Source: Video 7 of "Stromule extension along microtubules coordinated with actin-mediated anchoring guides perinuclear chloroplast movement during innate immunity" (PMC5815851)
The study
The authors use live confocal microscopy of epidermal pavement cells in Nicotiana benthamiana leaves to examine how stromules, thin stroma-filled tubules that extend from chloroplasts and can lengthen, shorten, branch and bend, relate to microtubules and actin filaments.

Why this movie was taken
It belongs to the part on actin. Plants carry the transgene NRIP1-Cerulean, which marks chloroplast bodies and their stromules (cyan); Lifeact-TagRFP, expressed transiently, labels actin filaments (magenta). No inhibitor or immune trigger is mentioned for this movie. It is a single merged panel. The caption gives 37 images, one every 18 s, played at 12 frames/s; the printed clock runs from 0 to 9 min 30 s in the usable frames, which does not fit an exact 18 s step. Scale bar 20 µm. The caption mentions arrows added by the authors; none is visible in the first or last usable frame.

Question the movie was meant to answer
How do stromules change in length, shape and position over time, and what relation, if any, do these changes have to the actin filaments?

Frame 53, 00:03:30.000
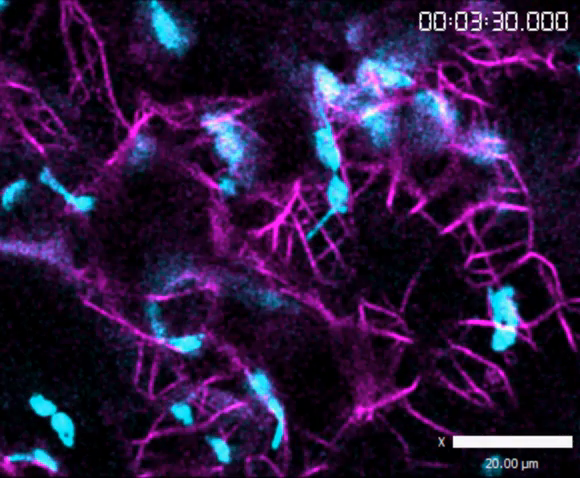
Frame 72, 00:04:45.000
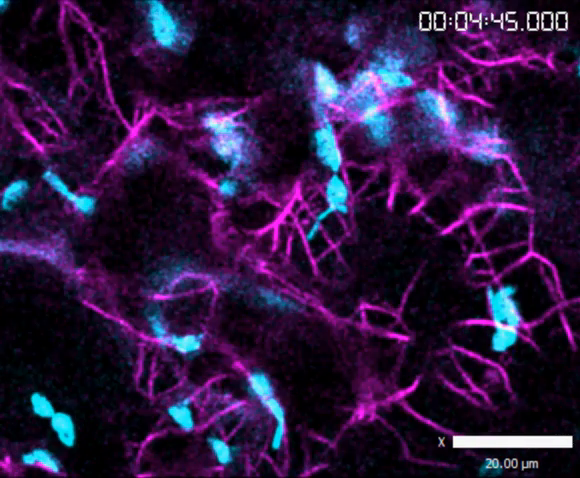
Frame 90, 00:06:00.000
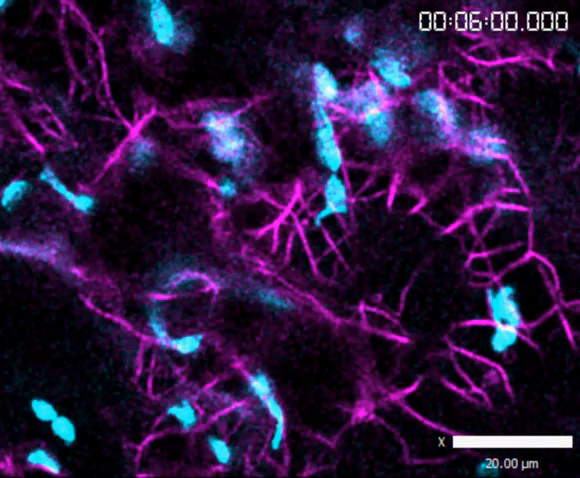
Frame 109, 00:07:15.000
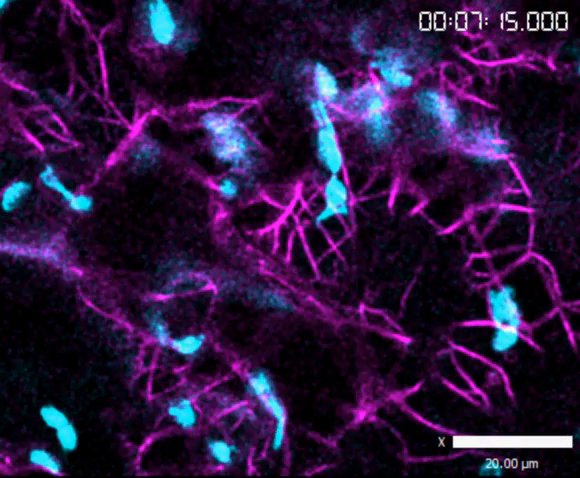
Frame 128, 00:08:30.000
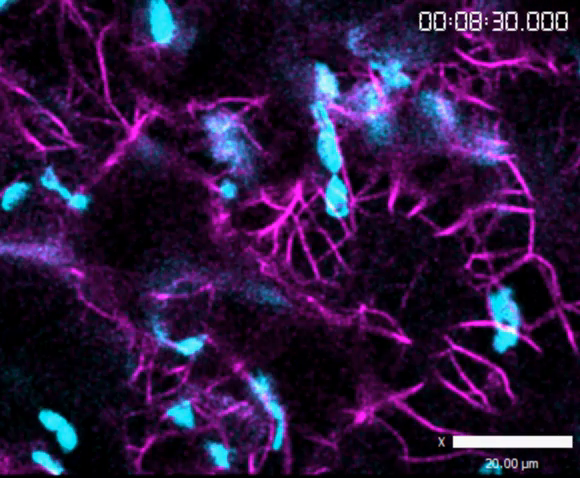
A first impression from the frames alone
The site where the stromule kinks becomes its stopping point before the final collapse. The frames show a straight tube that acquires a sharp corner at about 4:30 while its tip stays near the same filament. The distal part is lost between 5:00 and 5:15, and the new tip sits near the former corner for about two minutes before the rest collapses by 7:45. A sharp corner suggests a local contact or sideways force rather than general slack (inference). The order bend, distal release, pause, second release suggests that a mid-shaft contact took up load before the tip let go. Actin crosses there, but unlabelled ER or microtubules could provide the contact. This is one example.

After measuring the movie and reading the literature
Chloroplast tube bends, then pauses at actin strand
A thin tube reaching out from a chloroplast bends near an actin strand, shrinks back to about that place, waits over two minutes and then disappears; the authors already show and interpret this same event in their Figure 6B-C.

Stromules are thin tubes that grow out of chloroplasts. In this movie one of them, straight for over four minutes, bends sharply at 4:30 while its tip stays beside the same actin filament. Between 5:00 and 5:15 its outer part is lost. A bent stub remains for about two and a quarter to two and a half minutes and then collapses into the chloroplast by 7:45. Tracking confirms this in the one kinked tube (1 of 1). Its departure from a straight line is at most 0.20 µm up to f64 and 0.50 µm at f68; the tip drops from 7.0 to 4.6 µm in one step, rests near 4.6-3.9 µm for ten images, and is at 2.2 µm at f117. Repeated frames and drift do not account for it.

The cause is untested. Nothing was cut or inhibited here, there is no depth information, and ER and microtubules are unlabelled. The test I could run did not help an actin-specific reading: on two lines along the tube, 13-51% of the shaft is as close to a strand as the resting tip is, and 36-75% on a third. One event cannot separate contact from coincidence.

The finding's title also needs correcting. The tube does not stop at its corner. The corner persists in the stub about 3 µm along the axis, the strand crosses at about 3.6 µm, and the tip rests 1.0-1.7 µm beyond the corner.

The event is not new. Figure 6B shows this very stromule labelled tip bound, kinked and retracted, and its legend states that it retracted to the kink point interacting with the actin filament. Figure 6C is its kymograph. The paper's 82 retractions, 77.1% paused on actin and 5.7% off it, are the main reason to favour an actin-associated contact. It adds three more examples and electron microscopy of actin by a kink. ER contacts remain a serious rival. Actin disruption slows retraction in Figure 7C, which a simple release-from-anchor picture does not predict.

By eye, the kink and partial retraction recur in 1 of 3 other movies opened, Video 9, which Figure 8B already draws as retraction to an actin anchor. Video 6 shows a pause without an obvious corner, and a second stromule here shortens without one. Video 11, with fragmented actin, was sampled too coarsely to count.

Two small residues remain: the legend gives four minutes of anchoring where the movie shows two to three, and the strand drifts outward around the last release. That drift starts too early to be clear evidence of tension.

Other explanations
1. Unlabelled ER contact (about 20%). For: PMC10726010 shows stromules held at plastid-ER contacts and retracting when the link breaks; the source paper says such contacts may stabilise stromules like actin anchors. Against: nothing specific; not labelled.
2. Microtubule contact (about 10%). For: the paper reports kinked stromules at microtubule junctions and a microtubule at a kink by TEM. Not labelled here.
3. Chance overlap with the actin net (about 10%). For: the test in a check is not significant. Against: the paper's 77.1% versus 5.7% over 82 events, though its chance argument is by eye in the passages read.
4. Slack or body movement (about 5%). Body centroid shifts about 1.3 px (0.2 µm) from f60 to f75, less than the 0.5 µm sideways jump, but the base of the tube also moves sideways, so a contribution is possible.
5. Artefact: repeated frames, drift and focus loss do not explain it.

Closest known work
Nearest: PMC5815851 (opened), the source. Same stromule, same sequence, same actin-anchor reading, plus 82 counted retractions. Left as new: only that the tip rests about 1 µm beyond a bend that persists, where the legend says 'to the kink point', and the shorter pause.
PMC10726010 (opened, passages): Arabidopsis stromules held at local plastid-ER contacts, retracting when the contact breaks and changing shape through a contact along the tube; other organism and partner, no actin pause.
PMC5498514 (passages): discusses anchoring to actin and the nucleus, citing inhibitor work and Gunning 2005; no kink-then-pause in them.
PMC11094753 (passages): states that stromules extend, branch, kink and retract; no test of anchors.
Gunning 2005 (retraction, tensioning, anchoring) seen only as a citation, not opened.

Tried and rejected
A threshold tip tracker failed on several frames (f2, f9, f16, f69) and was replaced by a fixed-axis profile. Elastic recoil of the strand was tested and not accepted. The chance-placement test did not favour an actin-specific stop for this event. Frame repetition and drift were rejected as causes; body motion as sole cause. A left-side crop missed the intended chloroplast. Video 11 was viewed too coarsely to count. Video 10 and the other movies were not opened.

